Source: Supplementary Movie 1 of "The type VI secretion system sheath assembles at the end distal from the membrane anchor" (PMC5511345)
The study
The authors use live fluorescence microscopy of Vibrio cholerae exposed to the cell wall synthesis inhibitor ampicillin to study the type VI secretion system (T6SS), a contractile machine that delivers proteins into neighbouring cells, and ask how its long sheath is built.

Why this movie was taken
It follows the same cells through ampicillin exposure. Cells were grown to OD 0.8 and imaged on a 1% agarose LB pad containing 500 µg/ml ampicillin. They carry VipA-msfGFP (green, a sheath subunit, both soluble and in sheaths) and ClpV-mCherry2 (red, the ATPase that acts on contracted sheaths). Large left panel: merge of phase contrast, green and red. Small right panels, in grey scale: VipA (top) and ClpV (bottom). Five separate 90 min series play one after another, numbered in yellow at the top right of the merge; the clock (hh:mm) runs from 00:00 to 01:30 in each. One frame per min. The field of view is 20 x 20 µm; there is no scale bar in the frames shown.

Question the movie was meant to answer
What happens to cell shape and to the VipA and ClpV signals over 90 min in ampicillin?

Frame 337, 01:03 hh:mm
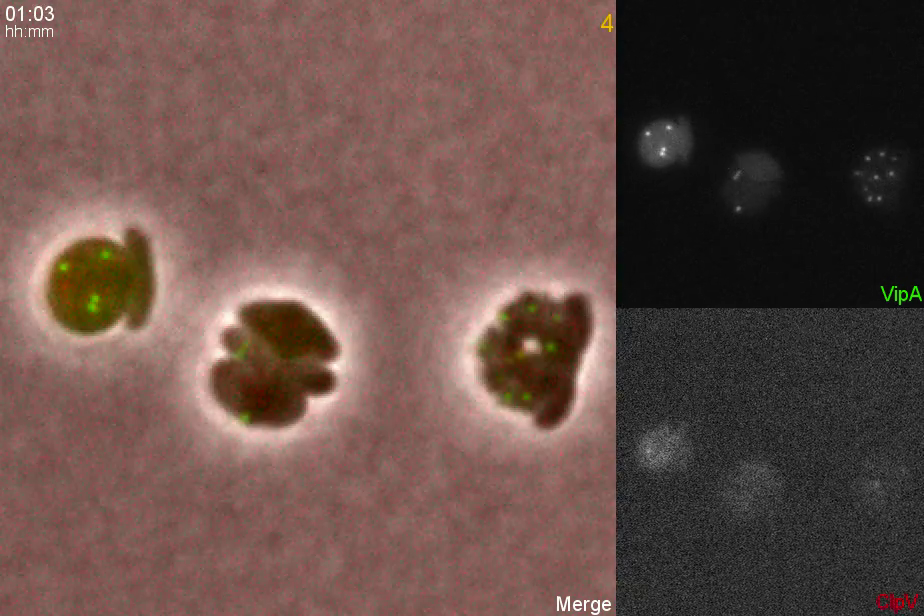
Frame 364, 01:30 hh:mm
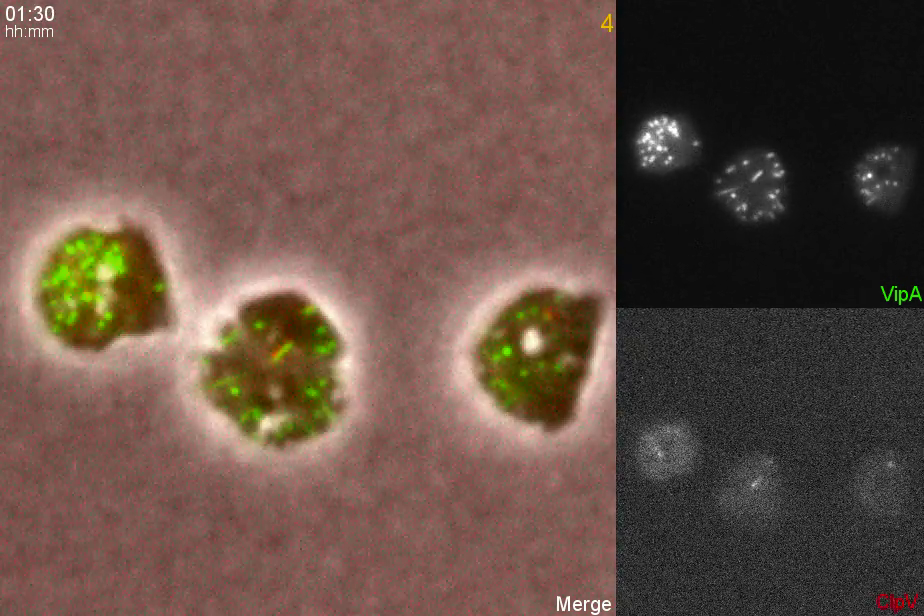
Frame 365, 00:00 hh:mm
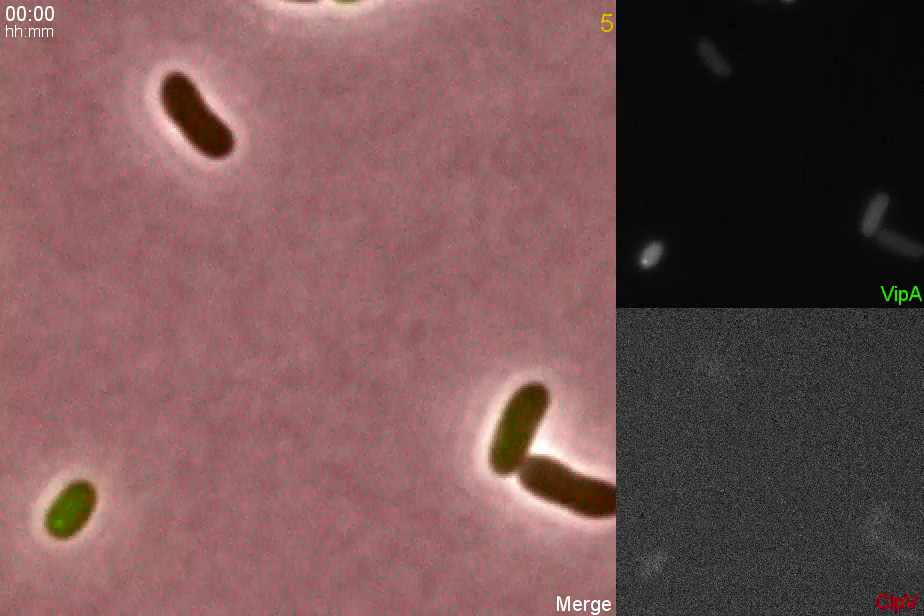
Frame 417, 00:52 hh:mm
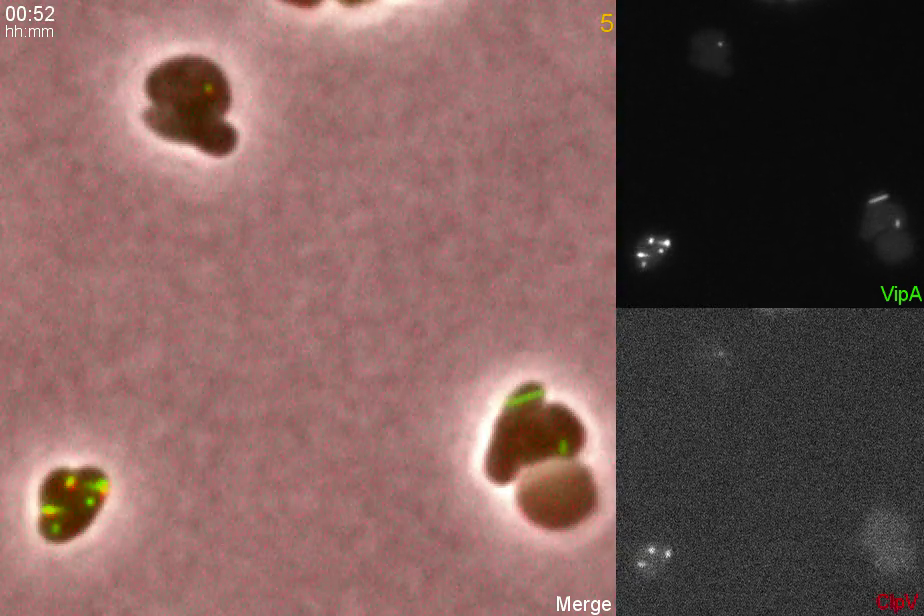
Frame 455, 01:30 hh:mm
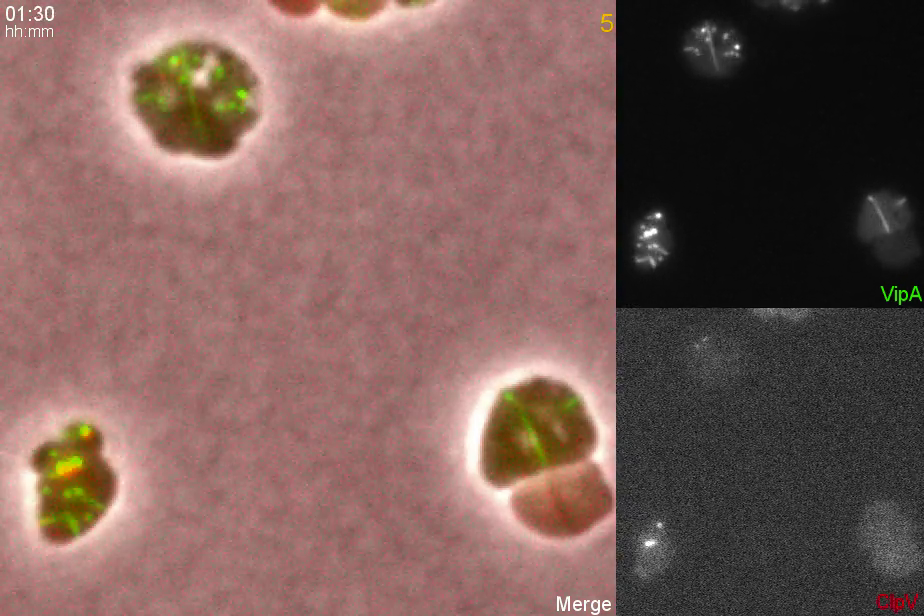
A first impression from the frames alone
Many T6SS foci appear within minutes, close in time to internal pale compartments. Seen: two swollen cells with few or no sheaths went from almost no VipA foci to about ten or more in 6-8 min, around when pale regions appeared inside them. In the series 4 pair, diffuse VipA stayed level and total VipA rose only modestly during the burst, so gradually crossing a subunit threshold explains it poorly. Known: each sheath needs a membrane complex and baseplate to start. Inference: a change in the inner membrane or periplasm may suddenly open many initiation sites, or release a block on initiation. Alternatively, envelope stress could induce assembly or cause stalled polymers. Rising VipA may sustain later growth in number.

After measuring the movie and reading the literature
Sheath spots multiply around when pale pockets appear
In cholera bacteria swollen by ampicillin, the number of T6SS sheath spots stepped up within five minutes of pale pockets appearing in 6 of 7 pocket-forming cells that could be timed, but which came first varied, and one further cell gained spots without any pocket.

The tests that would show cause (baseplate or membrane-complex label, periplasm marker, seconds resolution, a membrane-complex mutant at this stage) cannot be run on these movies, and the one causal test possible, order, came out against pockets as the trigger.

The type VI machine grows from an envelope complex through a baseplate to a sheath, so sheath number may be limited by starting places or by sheath protein. The reader saw cells go from almost no VipA foci to ten in minutes, as pale areas appeared inside them. Both events are real. In the series 4 pair foci rose from 0-1 to 10 in frames 330-337, four minutes after the first pale spot; in the series 5 upper cell from 0 to 12 in frames 435-440, with pale spots from 434-435, though 3-4 foci had come and gone just before. The step survives a fourfold threshold.

Among seven pocket-forming cells that could be timed, foci and pockets stepped within five minutes in six (mean lag -0.6, SD 4.6; r 0.87, permutation p about 0.01). Selection by eye and shared fields make that p indicative. Pockets came first in four and foci first in three, once by nine minutes. Two further cases do not fit: one cell stepped from 5 to 11 foci with no pocket, in the same minute as its neighbour, and one group could not be timed. In Supplementary Movie 3 the two pocket-bearing cells counted did not burst. Foci lay nearer to pockets than expected in two of four cases.

VipA is not excluded. Diffuse VipA was flat during the two clean steps, and levels at the step differed 3.5-fold between cells, so no common level is the trigger. But total VipA per cell rose 30-47% across the step, and a 20% rise in mean VipA preceded the step in five of seven cells. Age and size also remain open: three isolated pocket-forming cells stepped at 9-10 square micrometres. Some foci may be stalled: 19-47% had one in the same place five minutes later and 1-10% carried ClpV.

My reading is a shared late state of the wall-less cell that yields both pockets and more assemblies (about 45%); pockets directly opening sites is about 10%. The source, the nearest paper, shows detached membranes and many puncta in the same cells at 60 min (Supplementary Fig. 1a) but does not time or link them; Fig. 1 was also seen, Figs 2-5 were not. Pockets and excess periplasm in spheroplasts are known. What is left as new is the timing, in 6 of 7 cells of one movie.

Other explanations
1. Common clock or cell size, about 20%. For: both events are late; in series 5 three cells stepped at 66, 72 and 72 min, including the one without a pocket; three isolated pocket-forming cells stepped at 9.2-10.4 square micrometres. Against: steps span 55-76 min overall (55 and 67 within series 2, 59 and 70 within series 4); the no-pocket cell stepped at 5.6.
2. Rising VipA or T6SS expression, about 20%. For: a 20% rise in mean VipA came before the focus step in 5 of 7 cells, and its timing also correlates (r 0.69); total VipA per cell rose 30-47% across the step. Against: no common level; correlation lower than for pockets, though with n = 7 the difference was not tested. Hcp, VgrG and membrane complex are unlabelled.
3. Stalled or off-pathway polymers, about 15% as the main account. For: 19-47% of foci have one in the same place after 5 min, few carry ClpV, authors mention occasional static spots, Fig. 1d static class grows by 60 min. Against: most are gone or moved in 5 min, some turn ClpV positive, long sheaths still form.
4. Optical artefact of the foci, under 3%: they are in the separate VipA panel and survive a fourfold threshold.

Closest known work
Nearest: PMC5511345 (opened, source): same cells; shows membrane detachment and many puncta together in stills. Left as new: the step in focus number and its timing against pockets in 6 of 7 cells.
PMC10602287 (opened, passages): V. cholerae spheroplasts with excess, engulfed periplasm seen as translucent bulges; wall lost by another route; no T6SS in passages returned.
PMC7264237 (opened, passages): Lelliottia spheroplasts form vacuoles and large periplasm as membrane expands; no T6SS.
PMC6745524 (opened, passages): uses ampicillin V. cholerae spheroplasts for TssA; no burst in passages returned.
PMC6657622 and PMC7545191 (not opened, abstracts only): envelope sensing before baseplate assembly in Pseudomonas; V. cholerae sheath-tubes in membrane complex and baseplate mutants.
Six searches found no report of the timed association; limited to open papers.

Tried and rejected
First counting script gave no output, rewritten. The lowest focus threshold counts noise in bright cells, so step times use twice that value. Series 4 middle group not timed: pale area driven by gaps between cells. Foci at pocket rims: suggestive by eye, not upheld in two of four cells. Movie 3 no-pocket box returned zero throughout and is not a valid control, since the method was not shown to detect foci there. A common VipA level as trigger: rejected (18.2 to 63.1). My earlier draft said neighbours in a field did not change together; series 5 contradicts that and it is withdrawn. Series 3 was not measured.

